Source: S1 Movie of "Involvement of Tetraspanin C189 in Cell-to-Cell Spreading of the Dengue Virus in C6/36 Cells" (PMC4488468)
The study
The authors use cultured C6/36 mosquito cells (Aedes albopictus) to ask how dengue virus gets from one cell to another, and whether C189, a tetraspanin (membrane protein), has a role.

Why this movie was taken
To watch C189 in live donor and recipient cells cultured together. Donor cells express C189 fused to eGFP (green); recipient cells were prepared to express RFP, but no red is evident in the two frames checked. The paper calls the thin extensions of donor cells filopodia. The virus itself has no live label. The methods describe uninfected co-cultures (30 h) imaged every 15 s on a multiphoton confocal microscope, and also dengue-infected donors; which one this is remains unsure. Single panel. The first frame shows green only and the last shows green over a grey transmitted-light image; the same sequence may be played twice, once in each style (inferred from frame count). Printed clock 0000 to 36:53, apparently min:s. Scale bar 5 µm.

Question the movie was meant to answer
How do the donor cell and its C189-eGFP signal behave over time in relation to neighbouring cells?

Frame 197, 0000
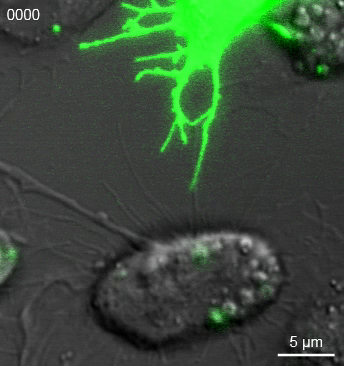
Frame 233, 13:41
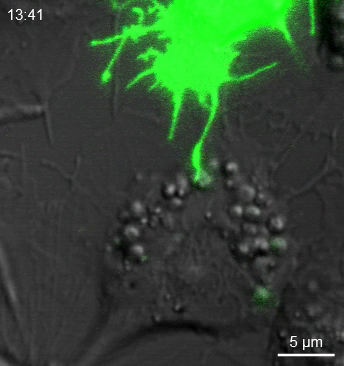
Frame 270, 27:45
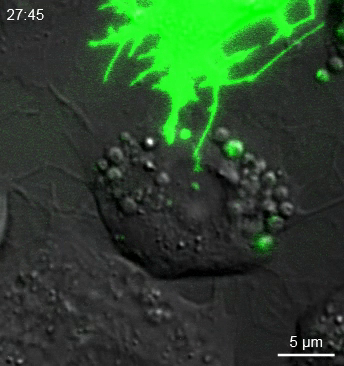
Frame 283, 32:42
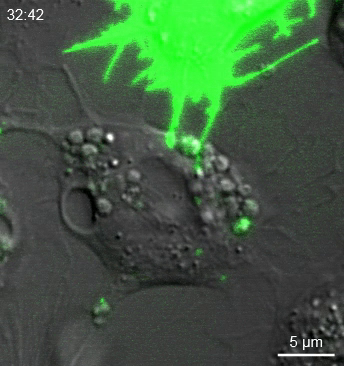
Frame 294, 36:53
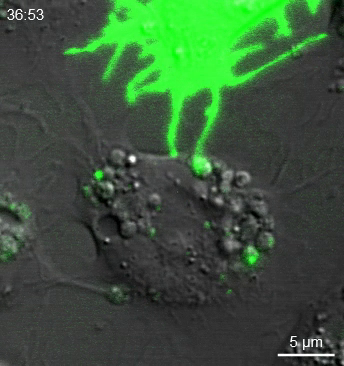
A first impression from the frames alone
A bright C189-channel body is reeled in at the end of the neighbour's retracting process. Frames: the body and process end move inward together over about 9 µm from 33:28 to 36:30, at nearly 3 µm/min, and the body ends at the neighbour's granule cluster. The steady direction differs from the earlier erratic steps of a similar free body. Inference: the neighbour may capture donor-derived membrane by adhesion to a retracting process, an indirect route needing no filopodial bridge. Donor origin and uptake are not shown, because the body was lost from view or not continuously identified.

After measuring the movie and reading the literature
Shed filopodium blob moves in with neighbour's process
In one event, a small bright blob that breaks off a mosquito cell's thin extension reaches a neighbouring cell, runs out along that cell's long process and comes back, moving with the shortening process for part of the way; uptake is not shown.

Untested first: the movie has one optical plane and no membrane, actin, acid-quench or virus label. It cannot show adhesion, inside versus outside, uptake or infection. There is one event and no second movie.

The inward run is real. A compact, bright C189-eGFP body goes from the left edge to the neighbour's granule cluster, 8.8 µm net in 3.04 min or 2.9 µm/min, on a directed path. Cell drift explains only 2.7 µm.

That it moves together with the process is true for part of the way. Matching the grey image round the body, the structure moved by the same step in 5 of 8 intervals, about 5.8 of the 9.8 µm path. A granule used as control matched in 7 of 7. The exceptions are informative. At first the body is beside the process; between 34:13 and 34:36 it jumps onto the swelling; the last two steps, at the cell edge, match no moving structure.

Two facts change the story. First, the body can be followed back to the donor: a bulge moves down a donor filopodium, waits near its tip for about ten minutes, moves back up and comes off at about 25:30-26:15, then drifts to the neighbour. Donor origin is thus better founded than the first reader thought, subject to a gap of two to three frames off-field. Second, it was already at the neighbour's granule cluster at 31:11, and then ran out in the direction of the same process, 6.6 µm in one interval. The reported capture is the return leg, and the first arrival did not hold.

The best reading, about 60%, is a shed donor body that sticks to the neighbour's process and is carried in as the process withdraws. The speed fits actin retrograde flow. A free body overlapping by chance, or transport inside the process, remain possible, and the three intervals without co-movement count for them.

In the passages and figures read, the paper uses the movie only for passage at the contact site of donor filopodia and shows nothing of this event. The nearest known result is protrusions that seize beads and retract; shed filopodial vesicles and migrasome uptake are also known. What is left as new is one instance in mosquito cells. It matters mildly, because shed bodies are an alternative to bridge delivery that the paper does not discuss.

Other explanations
(a) Body inside the neighbour, transported within its process: about 15%. For: it lay over the granules at 31:11; outward run at 17 µm/min; within the swelling in projection at 34:36-35:22. Against: lies beside the process outline in grey 187-189; only one or two intervals over the granules before leaving.
(b) Free body in the medium, moved by flow or fine threads and only overlapping the process by projection: about 20%. For: earlier steps of 1.8-6.6 µm in changing directions (net/path 0.67, p = 0.10, 6 steps); 3 of 8 inward intervals without co-movement. Against: 5 of 8 with it; directed inward path.
(c) Pre-existing autofluorescent granule or display/drift artefact: under 5%. Against: traced to the donor filopodium; compact and at or near display maximum, unlike the diffuse granules (160-235); the granule control tracks well; three renderings agree.
Separate identity doubt: about 15% that the body returning at 34:00 is not the one that left, since other bright bodies occur at the left edge (green 94, 97). This bears on donor origin, not on the inward run.

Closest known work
Nearest: PMC6032007 (opened): filopodia-like protrusions attach to beads, retract and pull them to the cell surface. Same action; differs in artificial beads, immune receptor, transfected rat leukaemia cells.
PMC2518865 (opened): HPV-16 carried inward on filopodia and retraction fibres at 2.2 ± 0.8 µm/min by actin retrograde flow. Same direction and speed range; differs in 55 nm virions and in transport along the protrusion.
PMC10585809 (opened): macrophage filopodial tip vesicles shed and taken up by fibroblasts; no pulling by a recipient process in the passages read.
PMC9023195 (opened, a check, review): migrasomes released and taken up by neighbours, mechanism stated as unclear.
PMC7335394 (opened): follow-up on C189 vacuoles and viral RNA in C6/36; no such event in the passages read.
Left as new: one instance in mosquito cells, with a C189-positive body traced to a donor filopodium.

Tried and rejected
Granule origin: rejected, the track leads to the donor filopodium. Playback or drift artefact: rejected. Cell drift as the cause of approach: 2.7 µm only. Co-movement over the whole path: not supported, 5 of 8 intervals. Texture-peak distance: too many peaks to prove contact, not relied on. 'Erratic' earlier phase: net/path 0.67, p = 0.10 with 6 steps, one placed by eye; not told apart from random, but too few to prove it. Searches for exosome surfing and viral cytonemes did not return the expected papers. The methods' 15 s interval differs from the printed clock (about 22.8 s); rates use the clock.

